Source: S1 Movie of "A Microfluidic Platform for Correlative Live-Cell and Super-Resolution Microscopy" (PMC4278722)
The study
The authors grow BS-C-1 cells (African green monkey kidney) in a PDMS microfluidic chip on the microscope stage, film mitochondria live, fix and immunostain the cells with automated fluid delivery, and image the same region by STORM, a single-molecule super-resolution method.

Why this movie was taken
It is an example dataset from the mitochondria experiments. Single panel, greyscale, with the imaging mode printed at the bottom. "Live-cell": widefield epifluorescence, 100x objective, mitochondria labelled with MitoTracker Orange, 45 s of live imaging before fixation through the chip, played 5x faster than real time; the methods give 10 or 20 frames per second. "STORM": the same region after fixation, reconstructed from localizations of antibody-labelled Tom20, a mitochondrial outer membrane protein; this is a still image, not a time series. Not stated: whether the cell is wild type or the GFP-tubulin line. No clock or scale bar is visible in the frames supplied.

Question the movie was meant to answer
What, if anything, do individual mitochondria do in the living cell, and how do the same mitochondria look in the super-resolution image?

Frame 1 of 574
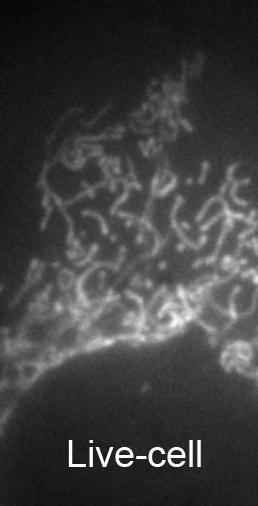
This BS-C-1 cell keeps its mitochondria as a population of separate and branched tubules, spread from the nucleus into the thin cytoplasm. In mammalian cells generally, kinesin and dynein carry mitochondria along microtubules, actin and ER contacts anchor or constrict them, Drp1 drives fission, and mitofusins and OPA1 drive fusion. MitoTracker Orange enters mitochondria according to membrane potential, so the labelled organelles were probably energised when they took up the dye. The experiment follows individual mitochondria for 45 s, long enough to catch transport or a single division or fusion, then fixes them and maps Tom20 on their outer membranes by STORM.

At the start the network is mixed rather than fully fused or fragmented: long curved tubules, a branched cluster, ring-like loops and small round mitochondria lie side by side. Mitochondria crowd against the smooth border of a large unlabelled area, almost certainly the nucleus, where the thicker cytoplasm stacks them and adds out-of-focus signal. Farther out they are sparser and individually traceable, so events should be easiest to follow there. Some dots may be tubules seen end-on, and apparent branches may be crossings, since widefield blur hides gaps below roughly 250 nm. One frame cannot show which mitochondria are moving.

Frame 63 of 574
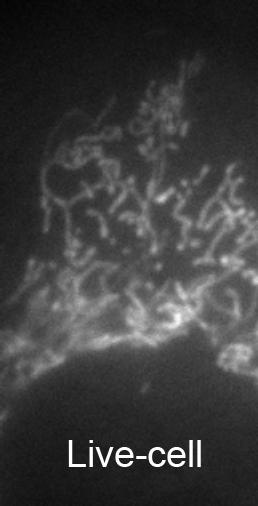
Individual mitochondria are bending and rearranging locally within seconds, while the network as a whole stays in place beside the nucleus. The clearest case is a long C-shaped tubule in the thin cytoplasm. It keeps its smooth arc for most of the interval, then buckles abruptly into a zigzag, its middle now reaching where a small round mitochondrion lay in the hollow of the arc. A short piece at its lower end now looks separate. Motors pulling against points where the tubule is tethered would probably produce such sharp kinks. Fusion with the small mitochondrion and fission at the lower end are both possible, but close contact or overlap would look the same at this resolution.

Nearby, a ring-like mitochondrion closes into a short, compact rod early on, so that loop was a transient shape, or a curled tubule that tilted. The branched cluster keeps its junctions while its arms flex, which suggests anchoring rather than long-range transport.

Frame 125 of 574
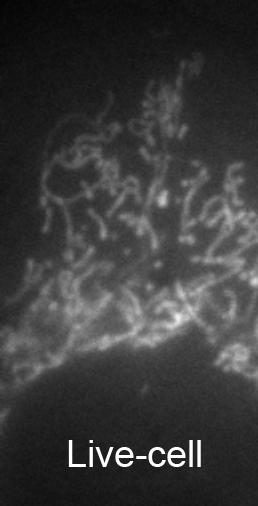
A small mitochondrion is towed across open cytoplasm on a thin thread, the longest excursion seen so far. It first sits close to the side of the long central tubule, then moves off over roughly 5 s until it meets the end of a short mitochondrion beside the kinked tubule. A faint strand leads back from it to the central tubule. It then slips back more than a third of the way and sets out again, as expected if a motor pulls against an elastic membrane tether. In COS-7 cells KIF5B extends and retracts thin mitochondrial tubules in this way (PMC7478960); which motor acts here is not shown.

The kinked tubule relaxes back toward an arc, so the zigzag was a reversible bend. A short side stub stays where it met the small round mitochondrion, favouring fusion or lasting attachment over chance overlap, and its lower piece stays alongside as a foot. It bends again and straightens, its upper end lining up with the short neighbour. The branched cluster's junctions hold while one arm stays arched, and small round mitochondria nearer the nucleus barely move.

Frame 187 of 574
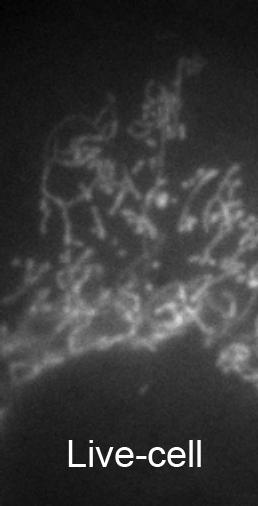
The thread holding the small mitochondrion gives way. The mitochondrion returns to the upper end of the stretched tubule and the strand behind it lengthens further; then the strand vanishes within a few frames, leaving a brief stub on the central tubule. The freed mitochondrion travels back in about 3 s and joins the central tubule nearer the nucleus, so its membrane may fuse there or only dock. In COS-7 cells about a fifth of thin mitochondrial tubules that do not fuse with a neighbour disconnect instead of retracting (PMC10998583). Rupture of that kind fits, although a strand thinned below detection is not excluded.

The kinked tubule is meanwhile drawn thin. Its signal collects in a thick upper rod, with a neighbour alongside, and a compact lower cluster. The link between them almost fades out, then a faint bridge is traceable again. Opposing pulls would draw out such a neck; Drp1 constriction, or fission and refusion, remain possible.

The arch in the branched cluster unfurls while its base holds. The central tubule draws in its nuclear-side tail, the bright mitochondrion beside it rounds up, and an outer tubule tip swings to meet a thin neighbour.

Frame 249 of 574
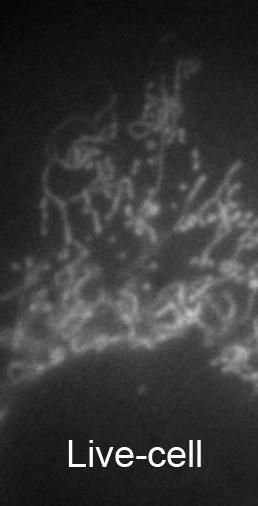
The stretched tubule partly recovers its link rather than dividing. Its upper rod moves back toward the lower cluster with the bridge visible throughout, supporting a drawn-out neck over completed fission. Early on, the short neighbour lying alongside its upper end slides off, moves away from the nucleus and becomes two linked-looking beads. It had been distinguishable as a parallel body, so release of a contact by a motor is more likely than fission of the stretched tubule; beading alone does not prove Drp1 constriction.

The small mitochondrion that came back to the central tubule briefly shows a fine filament pointing outward, then slides toward the nucleus and settles as a knob beside the bright mitochondrion, so that knob is an arrival rather than a budding fission site. The central tubule above it is left as a single thin strand.

Later the lower cluster lengthens until it appears continuous with the branched cluster, and a free curved tubule below the outer arc bends until its end meets a scaffold arm. Both are candidates for fusion, though shared contents would be needed to tell it from contact. A faint strand also runs from the lower cluster toward the group at the foot of the central tubule.

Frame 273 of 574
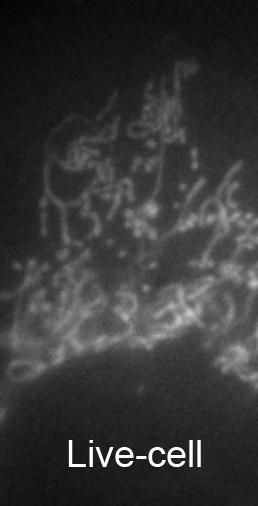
The cell makes and breaks contacts on two fronts. Next to the bright mitochondrion, the small knob on the central tubule comes loose as a short mitochondrion and travels away from the nucleus alongside that tubule in about 2 s, until it meets small mitochondria farther out. It had arrived there as a separate body, so undocking and motor transport explain this better than new fission.

In the outer cytoplasm a thin tubule comes apart from its neighbour: the two look continuous for most of the interval, then a gap opens quickly near the end, leaving a short straight rod pointing toward the cell edge. If this is the outer contact noted earlier, it was a transient touch rather than stable fusion. Fission at a thin joint is equally possible, and no constriction is visible beforehand.

The curved arm newly joined to the branched scaffold curls its free end into a hook while its attached end stays put. Most other small round mitochondria hardly move, so local forces on individual organelles explain this better than cell movement or flow. A beaded tubule group keeps a thin, tapered tail reaching the tip of a neighbouring clump; touch and fusion remain indistinguishable.

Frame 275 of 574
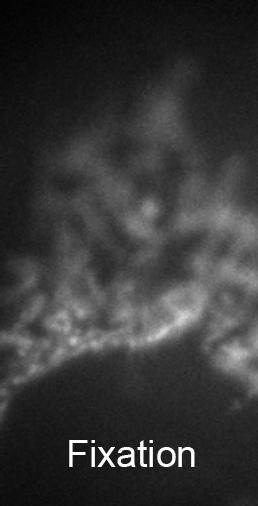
The cell is now being exposed to fixative. Aldehydes generally stop mitochondrial movement by crosslinking proteins, including motors and tethers, but these frames do not show when motion stops. In the first fixation frame the outer arc, its downward arms and the branched scaffold still match the last live view, with no sign of wholesale fragmentation or collapse. The whole thin cytoplasm then blurs together, which is loss of focus, probably from fluid exchange flexing the chip, rather than mitochondrial swelling.

The focal shift reveals the cell's depth. The outer mitochondria blur first, while those along the nuclear border stay sharpest and thin tubules between scaffold and nucleus briefly come into view, as expected if focus rises into thicker cytoplasm. A faint short mitochondrion within the nuclear outline fades at the same time, so it probably lies beneath the nucleus. Fissions or fusions cannot be judged until focus returns.

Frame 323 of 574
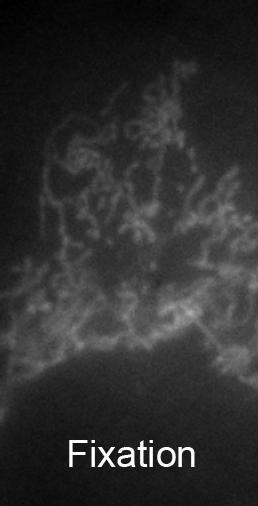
The fixed network comes back into view still tubular and branched, so exposure to fixative has not fragmented or collapsed it. The nuclear-side mitochondria sharpen first and the thin outer cytoplasm follows, as focus descends through the cell. The outer arc with its downward arms, the branched clusters and the lone rod near the cell edge are all recognisable. From then on they hold their shapes, with none of the bending seen live. Crosslinking of motors, tethers and cytoskeleton has probably immobilised them, though the blurred period hides exactly when motion stopped.

MitoTracker signal then fades across the network, and the bright rounded mitochondrion loses its prominence. Photobleaching and dye lost as membrane potential collapses are both possible; near the nucleus, defocus also adds haze.

A straight tubule spanning two perinuclear clumps becomes clear at the lower focus, while a faint diagonal strand disappears, probably because it lies higher. The faint mitochondrion within the nuclear outline briefly returns, supporting a position beneath the nucleus.

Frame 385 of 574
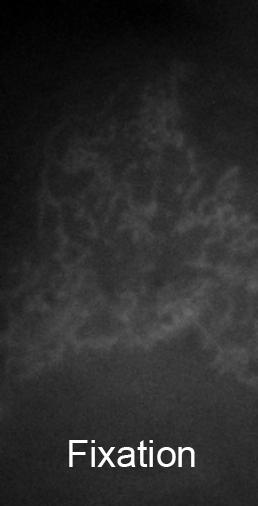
The fixed mitochondria are probably losing MitoTracker into the rest of the cell. Their signal drops sharply in the first half of the interval and then levels off, while the unlabelled nuclear area brightens and its border with the perinuclear mitochondria loses contrast. Photobleaching alone would dim the mitochondria without brightening the nucleus, so this shifts the balance toward dye release, although bleaching may still contribute. In other cells, cationic dyes spread into the cytoplasm and nucleus when membrane potential collapses, and MitoTracker Orange is retained only partly through its thiol-reactive group. Aldehyde-induced autofluorescence or haze from a slight focus change could also lift the nuclear signal.

The outer arc, the branched clusters and the straight tubule between the perinuclear clumps stay in place and keep their shapes as they dim. Fixation is therefore holding the network's architecture even as its dye contrast fades. The faintest outer tubules drop toward background, so their disappearance should not be read as fragmentation.

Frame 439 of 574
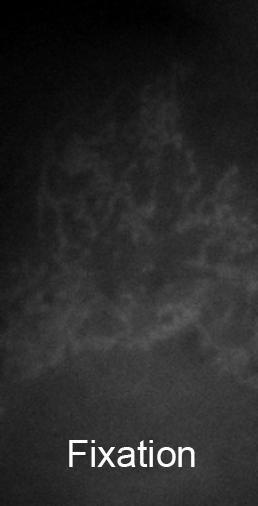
The fixed network changes little here: the mitochondria keep fading slowly while their architecture stays locked. The branched scaffold, the outer arc with its downward arms and the small loop at the nuclear border all keep their positions, with no bending, division or joining, as expected if aldehyde has crosslinked motors, tethers and membrane proteins.

Mitochondrial contrast declines gradually, most obviously in the thin outer tubules and in the straight tubule between the perinuclear clumps, which is now hard to follow. The nuclear area does not dim with them and may brighten slightly, so it is now nearly as bright as the mitochondria beside it. That still fits MitoTracker leaking into the rest of the cell, probably with some bleaching, but rising autofluorescence or haze could contribute. The slow pace suggests that most of the loosely held dye had already left, and the remaining signal may be the thiol-bound fraction. Because Tom20 is a membrane protein detected by antibody, its later STORM map should not depend on this dye.

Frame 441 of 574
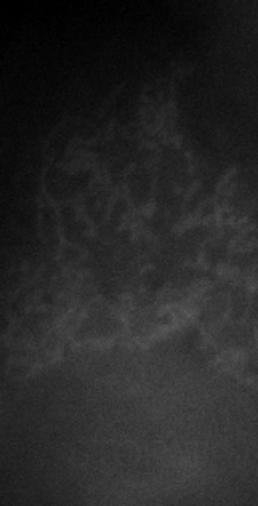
The fixed network does not remodel here; the record jumps to another view of it. Two frames are unchanged, then in one step the mitochondria dim and the nuclear area brightens by a few per cent, far more than it changed per frame before. The fixation label also disappears. This is the same direction as the slow MitoTracker loss, so the last view was probably taken later, after more dye had leaked or bleached, though a small difference in focus may contribute.

The outer arc and its downward arms become easier to trace and a small hooked mitochondrion grows clearer, while the straight strand near the perinuclear clumps loses contrast. A trace of the Tom20 image, about 2%, appears to be mixed in already, which may help some outlines. These changes therefore say little about the living organelles. No tubule breaks, joins or changes place, so crosslinking still holds the architecture, and the nuclear area stays nearly as bright as the mitochondria beside it.

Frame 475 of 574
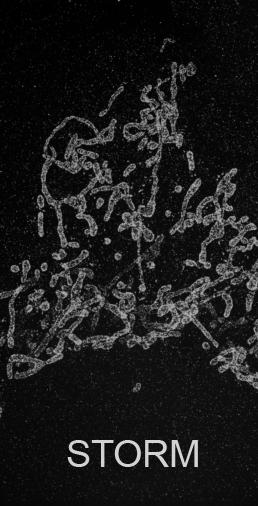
The fixed mitochondria are now mapped by Tom20 on their outer membranes; the gradual emergence is a crossfade between images, not remodelling. Many tubules resolve into paired edges around a darker core, and many small round mitochondria into rings, as expected when antibody marks the envelope rather than the interior. The outer arc with its downward arms and the branched clusters match the fixed MitoTracker view, so the architecture largely survived staining.

Perinuclear clumps separate into closely packed or crossing tubules, confirming that blur had merged some neighbours. A very thin straight strand runs from a central cluster toward the nucleus and ends in a small bulb. It carries Tom20, so it is probably a drawn-out mitochondrial tubule. Dimmer diagonal tubules probably lie out of focus.

The nuclear area holds only one small two-lobed mitochondrion, so its earlier brightness was not mitochondrial structure. Continuous Tom20 outlines suggest joined outer membranes, but cannot show inner-membrane fusion.

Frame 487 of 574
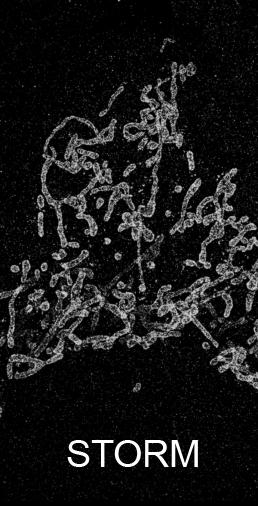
The fixed mitochondria do not change here. The last MitoTracker haze fades out smoothly, leaving the Tom20 map alone, and every outer-membrane outline stays where it was. The nuclear area darkens to scattered single points plus the small two-lobed mitochondrion, confirming that its remaining glow belonged to the widefield image. That mitochondrion now reads as two small rims in contact, so it may be a constricted organelle or two touching ones; a still image of fixed cells cannot say whether it was dividing.

The dim diagonal tubules stay faint after the haze has gone, so their weakness belongs to the Tom20 data, probably because they lie out of focus, though poorer antibody labelling is possible. The thin strand with its end bulb also persists, supporting a real membrane connection. Sparse points between mitochondria are probably nonspecific antibody or stray localizations, although some Tom20 outside the tubules cannot be excluded.

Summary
In this BS-C-1 cell, a largely stationary mitochondrial network remodels locally. Forces, probably from microtubule motors acting on tethered tubules, bend, stretch and tow individual mitochondria. Times below assume that frames 1–273 span the stated 45 s.

By about 10 s (frame 63), a C-shaped tubule buckles, then recoils by about 20 s (frame 125). Meanwhile a small mitochondrion is towed out from the central tubule on a thin thread (frames 76–104). The thread disappears near 27 s (frames 160–163) and the mitochondrion returns to the central tubule by frame 187. The C-shaped tubule is drawn thin by about 27–30 s and partly recovers by about 41 s (frame 249), after a neighbour slides off its upper end. At about 43–45 s a small mitochondrion leaves the central tubule for the periphery and a thin outer rod separates from its neighbour. Most small round mitochondria hardly move.

Fixation appears from about frame 274; its real duration is not given. After a focus loss, the network returns immobile and unfragmented (frame 323). Its MitoTracker contrast then falls while the nuclear area brightens (frames 323–439), probably because dye leaks out, as reported for MitoTracker dyes after fixation (PMC11087744), with some bleaching. A cut at frame 441 begins the crossfade to Tom20 STORM, dominant by frame 475, which shows the outer membranes of the same network as hollow tubules and rings.

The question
The movie answers partly. It clearly shows living mitochondria bending, stretching, recoiling, being towed and making and breaking contacts (frames 1–273), without wholesale network transport. It also clearly shows the same mitochondria as Tom20-bounded tubules and rings (frames 475–487).

Fission and fusion remain unproven, because widefield blur hides narrow gaps and necks, and no matrix mixing was measured. STORM helps: in frame 487 the probable stretched tubule has one continuous outline, against completed division, while the outer rod and the short mitochondrion beyond the tubule's end are separate. That short mitochondrion looked like a parallel neighbour before it left, so lost contact is more likely than fission; for the outer rod it is unknown. Fixation also leaves an unobserved interval before the STORM structure.

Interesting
A small mitochondrion is pulled out on a thread, slips back, is pulled out again, and returns once the thread disappears (frames 76–187). This resembles KIF5B-driven dynamic tubulation (PMC7478960) followed by tail-autotomy fission, in which thin tubules disconnect under tension (PMC10998583). I am confident of the movement, less sure that the thread broke rather than faded. A second thin strand, with Tom20 along it, ends in a bulb near the nucleus (frame 487). It is already visible with MitoTracker just after fixation (frames 298–310) and faintly in late live frames, and its bulb matches a small round mitochondrion seen live, so it is not a staining artefact. Live super-resolution imaging with outer-membrane, matrix and microtubule markers, with and without KIF5B knockdown, would test both.

One downward arm of the outer arc is two separate pieces in STORM. The dip between the pieces deepened while the cell was alive, from about 0.75 to 0.5 of the brightness either side (frames 1–271), so the separation probably began before fixation. Whether this is fission or two touching mitochondria drifting apart is unclear. Photoactivating a matrix protein in one piece would test continuity, and live Drp1 imaging would show whether Drp1 marks the gap.

A tubule thins until its link almost vanishes, then partly recovers (frames 125–249). Outer and inner membranes may resist or reverse necking short of scission. I am fairly sure of the recovery, but defocus could mimic some of the thinning. Fast volumetric imaging of matrix and outer membrane, with Drp1 inhibition or microtubule depolymerisation, could separate pulling from constriction.

